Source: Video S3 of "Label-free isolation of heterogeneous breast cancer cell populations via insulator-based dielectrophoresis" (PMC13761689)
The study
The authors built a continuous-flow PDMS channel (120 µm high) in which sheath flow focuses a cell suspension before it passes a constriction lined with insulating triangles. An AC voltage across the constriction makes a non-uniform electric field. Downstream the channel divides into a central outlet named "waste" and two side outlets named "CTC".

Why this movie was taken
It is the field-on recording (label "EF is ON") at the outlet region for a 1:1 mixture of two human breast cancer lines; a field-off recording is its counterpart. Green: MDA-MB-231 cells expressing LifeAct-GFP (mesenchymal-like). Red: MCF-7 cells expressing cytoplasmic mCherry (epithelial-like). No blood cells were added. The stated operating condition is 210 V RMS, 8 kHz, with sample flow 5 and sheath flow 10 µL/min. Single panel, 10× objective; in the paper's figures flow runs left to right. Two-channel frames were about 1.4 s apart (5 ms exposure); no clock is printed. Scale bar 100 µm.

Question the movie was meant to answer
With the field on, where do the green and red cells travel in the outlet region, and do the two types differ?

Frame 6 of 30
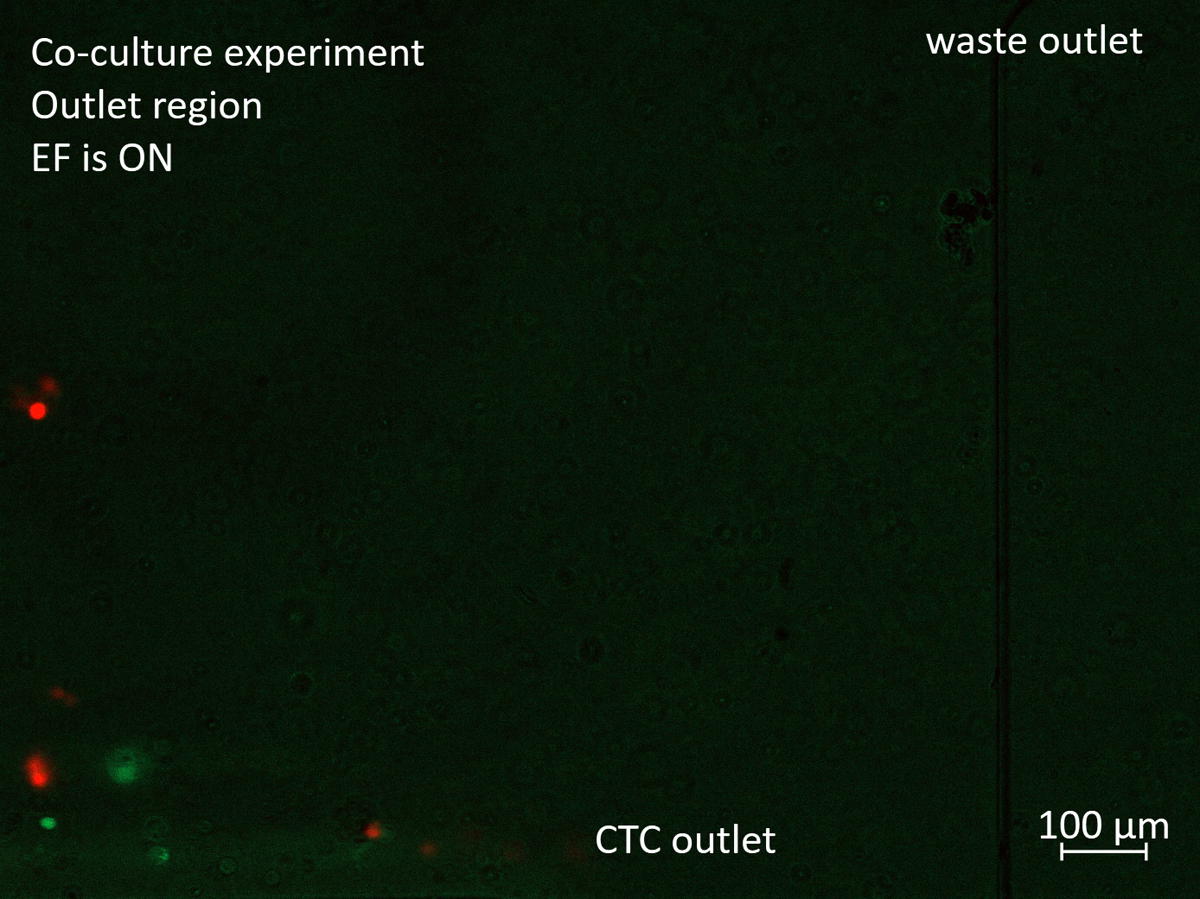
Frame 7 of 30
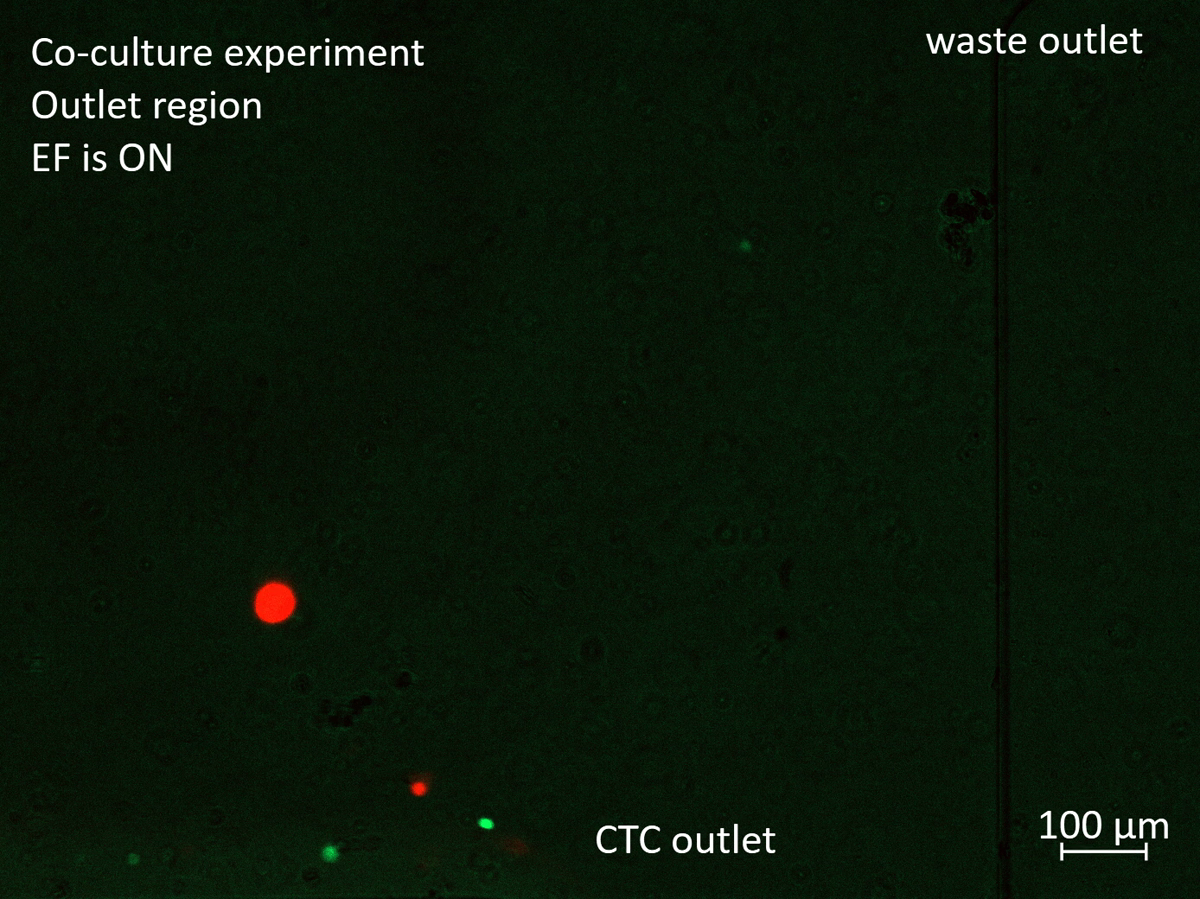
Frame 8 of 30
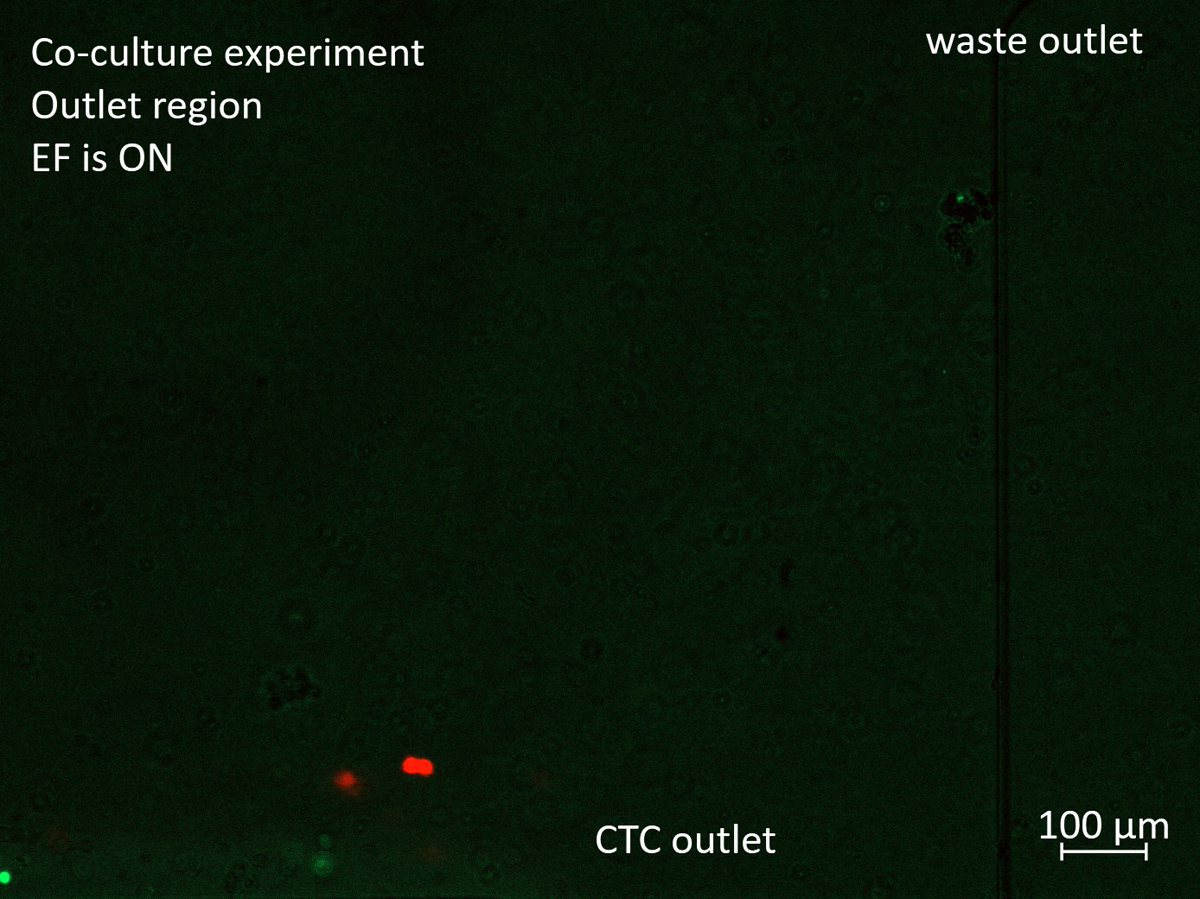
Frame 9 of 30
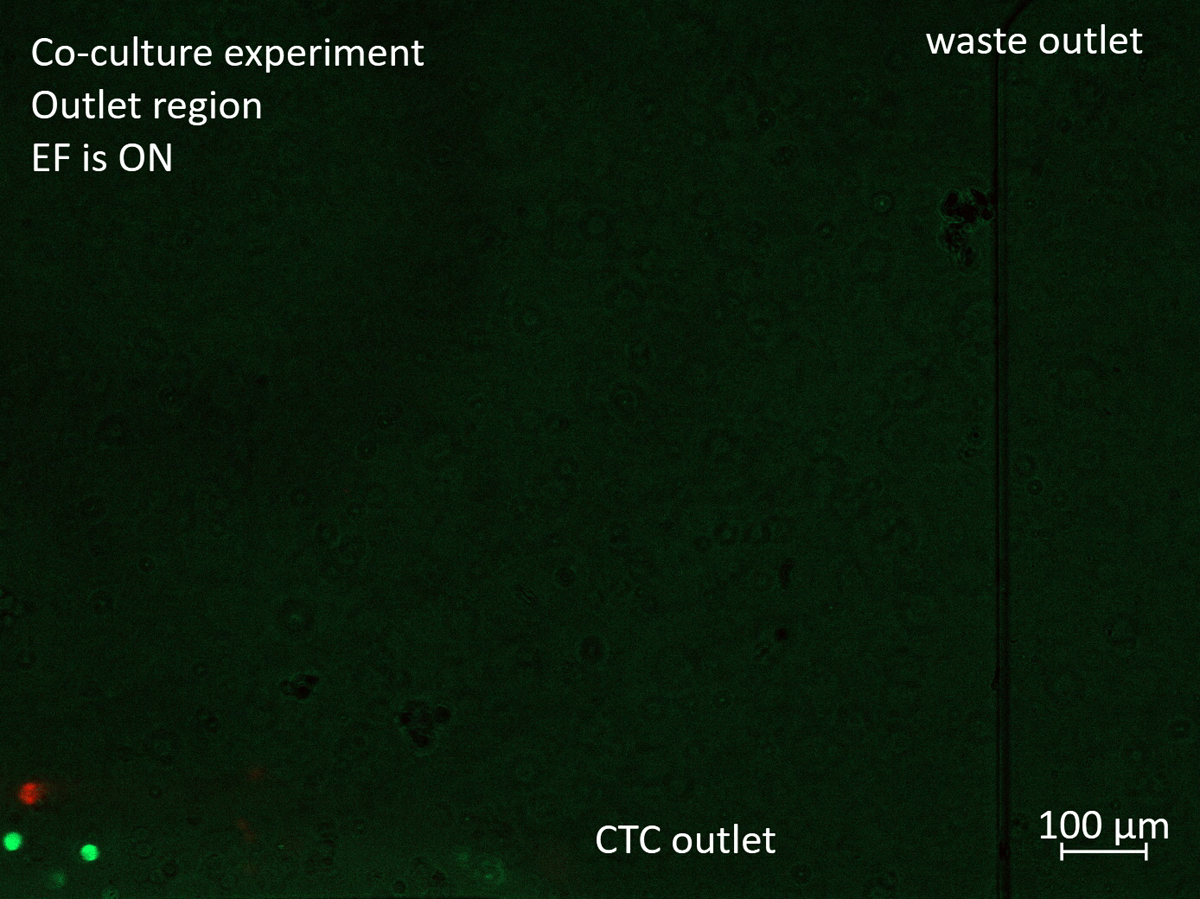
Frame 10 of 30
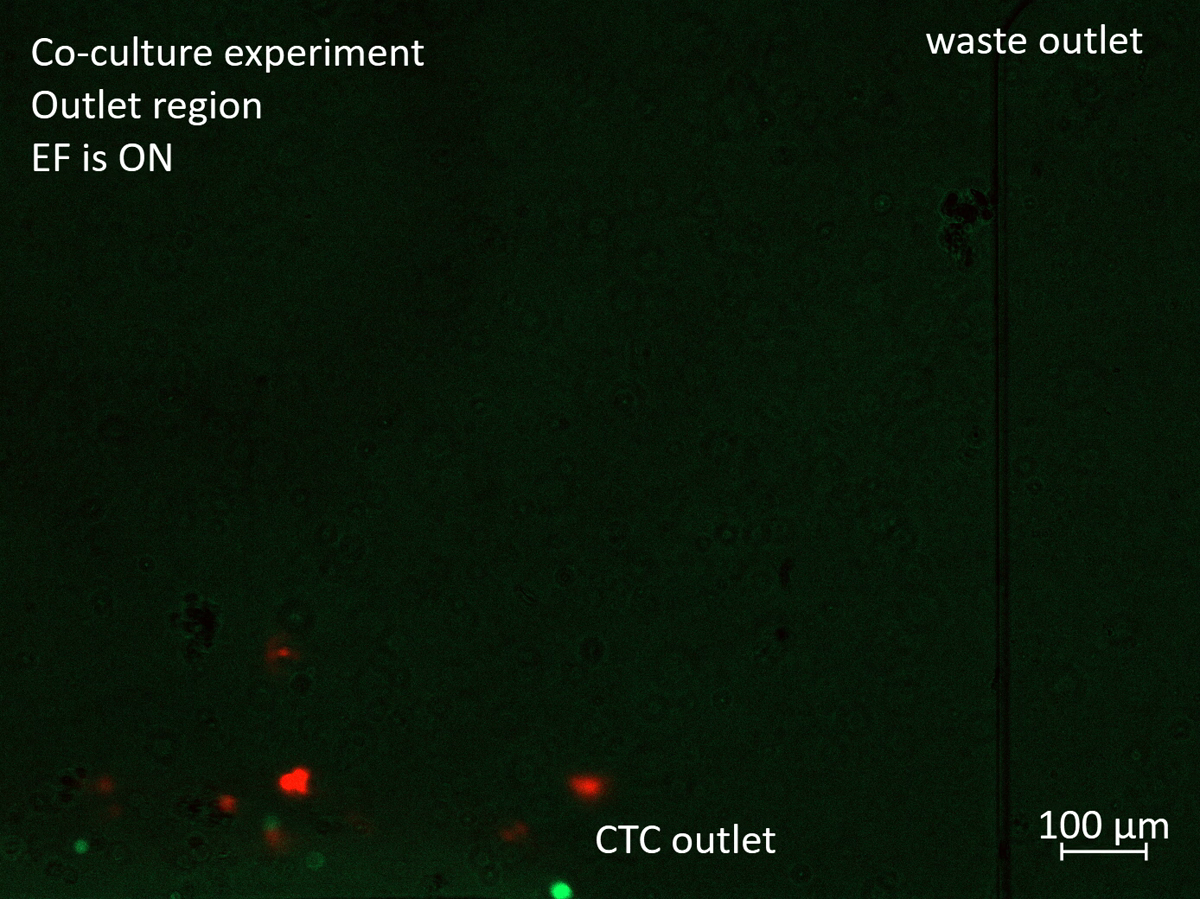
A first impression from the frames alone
The largest MCF-7 bodies run inward, opposite to simple volume-dependent deflection. Seen: the ~50 µm mCherry sphere (frame 7), the many-lobed cluster ~480 µm inward (frame 20), the uneven clump ~240 µm inward (frame 23) and the four-lobed cluster ~230 µm inward (frame 25) all run inside the band of single MDA-MB-231 cells. Known: at equal polarisability and exposure, dielectrophoretic drift grows roughly with radius squared, so clusters should be moved most. Guesses: clusters start nearer the centre, polarise differently, or are pressed against an insulator or wall. In the last case a body's centre sits one radius from the surface, and the widening channel then magnifies that distance, as in pinched-flow fractionation, so big bodies would end up farther in. Counter-examples are the ~35 µm three-lobed cluster of frame 10, which ran no farther in than a smaller MCF-7 body, and the ~28 µm MDA-MB-231 cell of frame 13, which stayed outermost. With the field off, the largest MCF-7 bodies also ran nearer mid-channel, but only ten were available.

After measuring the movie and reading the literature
Largest red cell bodies run slightly nearer mid-channel
In one recording, 4 of the 8 largest red MCF-7 bodies, against 10 of the other 50, left the sorting chip well inward of the main cell lane; the trend is weak, is missing in the green cell line, and a size ordering of the same sign was seen at the constriction with the electric field off, so the field is not shown to cause it.

Two limits first. No body can be followed through the constriction at 1.4 s per frame, so cause is untested. And one test went against part of my own reading: with the field off, reds and greens of equal size do not differ in position (S2), so entry position does not explain why reds run inward of greens here.

The movie shows MCF-7 (red) and MDA-MB-231 (green) cells leaving a dielectrophoresis chip with the field on. The reader noted that the largest red bodies run inward, although dielectrophoresis should move large bodies most. All 4 named bodies are there: 287 (frame 7), 207 (frame 23) and 224 µm (frame 25) inward of the local green lane, and frame 20 nearer mid-channel still. But of 12 large reds measured, 6 lie only 49–94 µm inward, including frame 28, second largest by area. Across reds the trend is weak (rho −0.31, n=56, p=0.02) and loses significance without the four largest; 4 of the top 8, against 10 of the other 50, are far inward. Some are single-cell sized. Greens show no inward trend.

Is the field needed? Just past the constriction with the field OFF (S2), larger bodies lie nearer mid-channel in both lines (red −0.51, n=60; green −0.41, n=76). Against a general rule: S8, field off, has no ordering (red n=130), S4 only a weak one in red, and S4 greens lean the other way. S7, field on, gives a hint in red.

The contact idea has limited support: large reds are seen at insulator tips, and lower-wall reds stand off farther with size (+0.54, n=26). But the upper wall does not repeat it, lower-wall greens go the other way (−0.30, n=61), and a simple pinched-flow estimate overpredicts frames 7 and 28 and underpredicts 20, 23 and 25, though it fits 24 and 21.

My reading, at about 45% and for MCF-7 size only, is that large bodies already travel nearer the midline without the field and keep part of that ordering when it is on. Chance and selection remain a serious rival (25%).

In the text read, the paper names initial position and cell size as factors but does not plot size against position. I saw Fig. S3; the main figures were not available. The nearest paper opened, PMC5002493, covers size sorting at a pinch. What remains is a modest size ordering of a known kind. High-speed tracking of sized bodies, field on and off, would settle it.

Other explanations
1. Chance plus selection of striking bodies (about 25%). FOR: p 0.02–0.03, uncorrected, lost without four bodies; 6 of 12 large reds not far inward. AGAINST: same sign in S7, S4 and S2 reds.

2. Contact with an insulator, then magnification (about 13% as main cause). SEEN FOR: large reds at tips (S1 f8, f17); lower-wall reds stand off with size (rho +0.54, n=26, p=0.005). AGAINST in S1: upper-wall reds n.s. (+0.25, n=25); over all upper reds the sign reverses (−0.25, n=38, p=0.13), and larger reds are more often near that wall (9 of 15 at 23 µm and above vs 4 of 14 at 14–18 µm); lower-wall greens go the other way (−0.30, n=61, p=0.02). My simple estimate (parabolic profile, 74 µm gap, minor axis as contact radius), predicted / measured µm: f7 460/287, f28 185/61, f10 153/82, f23 15/207, f25 37/224, f20 184/about 510, green f13 146/−17, f5 green 102/−15, f20 green 93/−1. Closer: f24 141/156, f21 69/49; within about twofold: f8 47/94, f6 40/84, second f10 45/90, f5 157/269.

3. Different polarisability of MCF-7 or clusters (about 12%). FOR: size-matched type offset in S3, absent in S2 with the field off. AGAINST: not repeated in S7 (red median y 984, green 959), where green includes unlabelled objects. Explains the type offset better than the size trend.

4. Low-frequency electro-osmotic wall repulsion (about 5%). Published for small beads below 10 kHz in low-conductivity liquid, near 8 kHz and 2 mS/m here; untested for cells.

Focus or saturation inflates f5, f24, f28, not the resolved lobes of f20 and f25.

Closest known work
Nearest opened: PMC5002493 (selected passages): simulated asymmetric pinched flow; cells aligned on a sidewall of a pinch go to different branches by size. Differs: no field, asymmetric sheath, simulation. It cites Yamada 2004, the original method, which I did not open. Left as new: only a weak within-MCF-7 size ordering in this insulator device, and a field-off ordering in S2; no new principle.

PMC13761689 (source, opened): same movie; names initial position and cell size as factors, no size-position measurement in what I read.

PMC12138874 (opened, selected passages): beads at constrictions below 10 kHz; wall repulsion can prevent tip trapping. Differs: 0.5–3 µm beads.

PMC8581963 (opened, selected passages): electro-osmotic vortices at triangular insulators. Differs: tracer beads, no cells.

PMC5446400 (opening only): CTC clusters separated by size and asymmetry.

PMC10145537 (opening only): inertial migration of single cells and clusters depends on initial position; inertial regime, unlike Re about 0.2 here.

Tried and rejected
- Size against the green band as evidence: rejected, mixes cell type with size; repeated within each colour.
- Entry position as the cause of the red-green offset: not supported, no size-matched difference in S2.
- Motion smear or x-position behind S2: partialling on x and x>700/x>850 cuts; it stayed, weaker for in-focus reds at x>850 (raw p=0.08; partial −0.52, p=0.025).
- Blur inflating size in S3: peak >100 only; red stayed −0.33, lost without the four largest.
- Pinched-flow estimate: misfits in both directions.
- Large reds choosing one wall in S1: p=0.14, not established.
- Cell-type offset as intrinsic: does not repeat in S7, where green is contaminated.
- Not possible here: tracking single bodies through the constriction; opening S5 and S6.

